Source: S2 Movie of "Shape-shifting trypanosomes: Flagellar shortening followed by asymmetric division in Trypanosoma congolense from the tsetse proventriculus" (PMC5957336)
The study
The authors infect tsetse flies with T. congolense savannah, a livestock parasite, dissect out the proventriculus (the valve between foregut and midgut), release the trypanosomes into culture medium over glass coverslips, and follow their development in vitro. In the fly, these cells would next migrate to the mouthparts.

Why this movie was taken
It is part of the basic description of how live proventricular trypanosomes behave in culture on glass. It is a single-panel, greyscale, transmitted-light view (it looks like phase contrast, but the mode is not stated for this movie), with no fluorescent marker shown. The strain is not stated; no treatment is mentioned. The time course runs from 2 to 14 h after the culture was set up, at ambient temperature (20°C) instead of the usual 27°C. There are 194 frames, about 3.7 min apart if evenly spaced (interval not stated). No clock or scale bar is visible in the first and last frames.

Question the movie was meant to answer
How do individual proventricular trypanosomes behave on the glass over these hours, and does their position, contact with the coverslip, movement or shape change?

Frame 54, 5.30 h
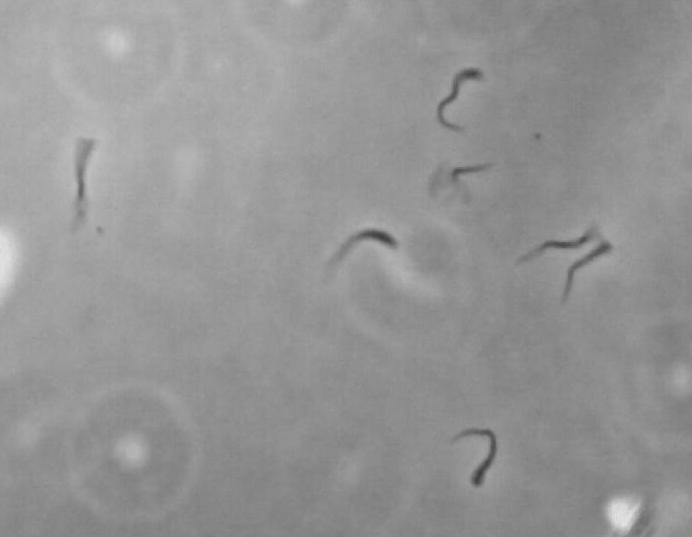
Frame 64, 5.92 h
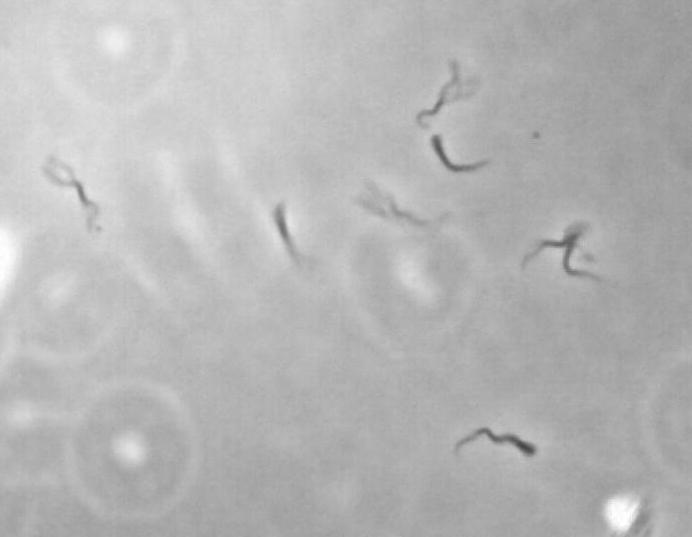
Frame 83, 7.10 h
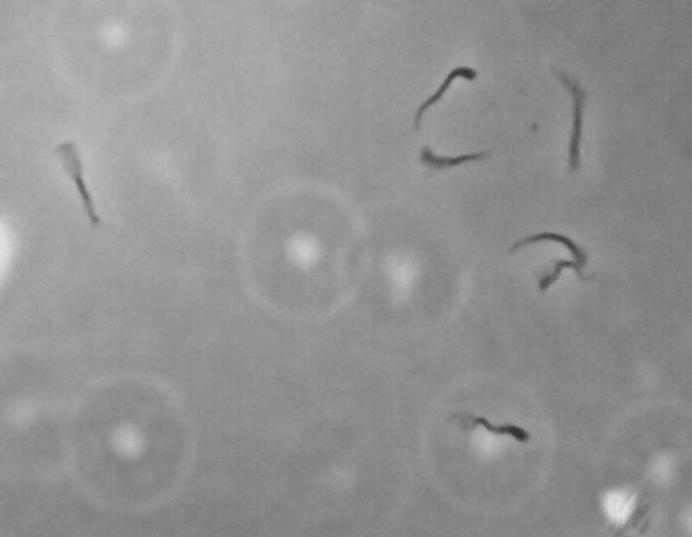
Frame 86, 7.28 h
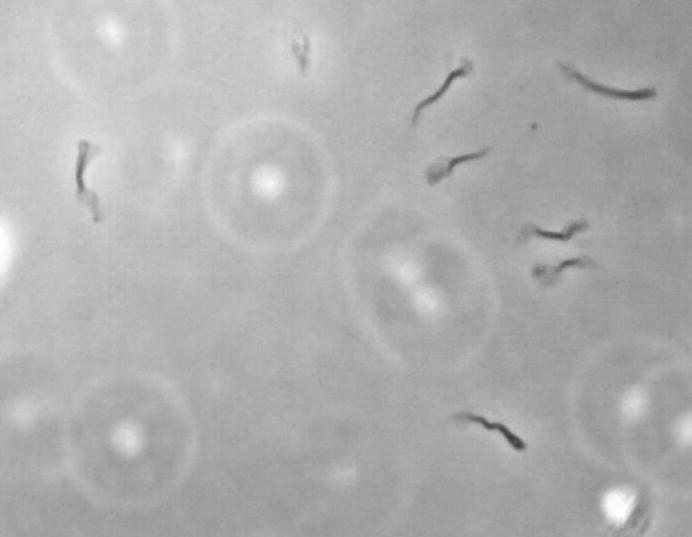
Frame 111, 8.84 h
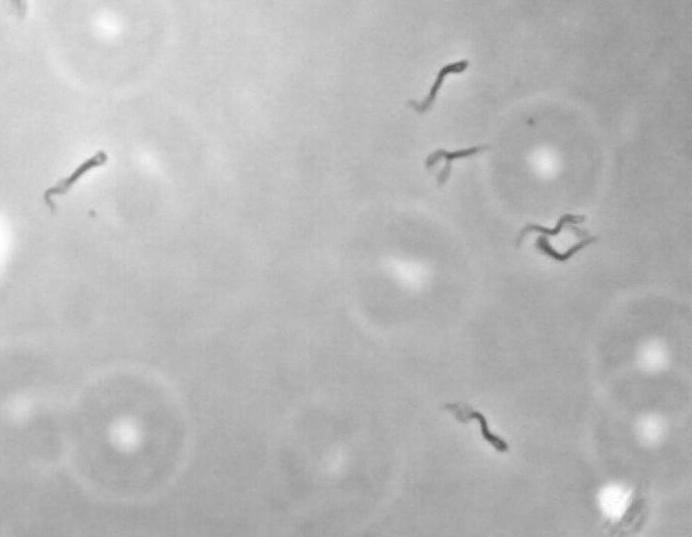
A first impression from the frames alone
An anchored trypanosome turns through more than half a revolution about its mid-body hold over about 8 h, mostly in one direction. Seen in frames: at 5.05-5.30 h the lower cell's thin end points down and left, with its broad end up and right. By 5.73-5.92 h the thin end points down-right, at 6.1-7.8 h right, at 8.5-8.8 h up-right, and from about 9.5 to 13.5 h roughly up. The broad end turns in the same sense, from up-right through left to down. Measured against the fixed speck, the thin end follows an arc around a steadier middle. My notes recorded a swinging tip but missed this net rotation. Inference: the hold behaves as a slow swivel biased in one direction, not only a hinge for beating. The chirality of the flagellar beat near glass could ratchet a small contact round, or contacts could be remade stepwise on one side. A rigid, extended plaque should resist this, so the hold is probably small or constantly renewed.

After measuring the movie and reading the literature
Some anchored trypanosomes swivel, then turn less
One of six tsetse-fly trypanosomes stuck to glass turned more than half a circle about a fixed spot over several hours, after first turning the other way, two more swung about a quarter turn and back, and all of them later held nearly steady directions.

Trypanosomes leaving the tsetse proventriculus must hold onto a surface before they remodel and divide. S2 follows six that stay attached to glass. The first reader saw the lower cell of a crowded pair turn more than half a revolution about its hold, and read a swivel biased in one direction.

Three tests bear on the cause. The contact was not imaged, so its size and renewal are untested. Bias came out against the reader. Whether turning fades because the hold stiffens or because the cell's lever shortens stayed open.

The turning is real in this cell, 1 of 6. Two specks show the field did not rotate. The held segment stays within about 0.2 µm while its axis turns 235 deg anticlockwise on screen, frames 33-193; over frames 50-186 it turns 179 deg. The pair never swap.

It is not one-way. The same cell first turned 112 deg clockwise. The left and top cells also have runs of about 100 deg and reversed by 72 deg or more. The other three never exceeded 64 deg. A sign-flip test gives p = 0.16 for the lower cell and 0.20-0.83 for the rest; it is weak, with 11 steps per cell. Pooled large steps are 14 against 10. S3 is the same field continued, and there the lower cell stays within 27 deg for frames 201-460.

Turning lessens with time in 5 of 6 cells, by about two thirds or more in 4; the upper pair cell turned more late. I infer an early hold that fixes position but not orientation, pushed round by the beat or a neighbour. A contact repeatedly remade would look the same at this frame interval, and the paper does report the zone migrating.

The settling may be a maturing hold. But the authors' tables put the posterior end 18.9 µm from the depot at 4 h and 10.2 µm at 14 h, so the lever halves. My reach measure changed only 0.80-1.24 fold, but it includes the free thin end and merges touching cells, so it does not settle this. Depot build-up (Fig 3) overlaps in time; no link is shown.

Figs 2-5, S2 Fig and S1 and S3 Tables record shape, attachment and depot, not orientation, and the passages read do not mention turning. The nearest paper opened is on Leishmania adhesion, where early adhesion is reversible and the body later stands upright. What is left as new is modest: large reversible turning about a fixed hold in 3 of 6 cells, in one field with no independent repeat.

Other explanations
1. One-way swivel or chiral ratchet (first reader): about 5%. For: the 235-deg run, 1 of 6. Against: the same cell reversed (112 deg), two others reversed, sign-flip p = 0.16 for this cell, pooled 14 vs 10, halt in S3.
2. Contact remade stepwise or migrating along the flagellum: about 20%, may co-occur. For: the paper reports the zone moving from tip to mid-flagellum. Against: migration alone does not need rotation. 3.7-min frames cannot separate it from a swivel.
3. Steric pushing by the neighbour as sole cause: about 10%. For: the largest turner is in the pair. Against: separate left and top cells also turn about 100 deg.
4. Artefact (swap, drift, field rotation): under 3% (pairU and bottom stay within 42 deg by the same measure).
5. For the settling only: shorter posterior lever instead of a stiffer hold. For: S3 Table gives depot-to-posterior 18.9 µm at 4 h and 10.2 µm at 14 h, and the depot lies at the attachment. Against: overall reach from the pivot changed only 0.80-1.24 fold while turning fell to 0.12-0.34 in four cells. But reach includes the free thin end, which lengthens, and touching cells merge in the pair, so this does not exclude the rival. Unresolved.

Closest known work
Nearest opened besides the source: PMC10195081 (Leishmania haptomonad-like cells on glass, passages read). Same: staged adhesion over 2-9 h, reversible early, cell and flagellum shorten, body rotates at maturation. Different: that rotation is from flat to upright at the end, not in-plane turning about a fixed spot early on. PMC5957336 (source, opened): same cells, attachment zone migration, no turning. PMC11520290 (Crithidia adhesion, searched for rotation words, no match). PMC11322530 and PMC13416946 (adhesion proteins; search openings only, not opened). Left as new: large, reversible in-plane turning about a fixed hold in 3 of 6 cells, with less turning later in 5 of 6. Searches found nothing closer; they cover open titles and abstracts only.

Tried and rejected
One-way bias: early clockwise run in the same cell, reversals in two others, sign-flip p 0.16-0.83, pooled 14 vs 10, halt in S3. Identity swap, drift and field rotation: not seen. Independent repeat in S3: same field. Reach test for the lever rival: run, inconclusive. My earlier figures from f1 (for example 160 deg clockwise) included noisy early frames; f16 onward is used now. Limits: axial angle, 9-frame windows, six cells, one field, viewing side unknown, first 50 or so S3 frames unreliable.

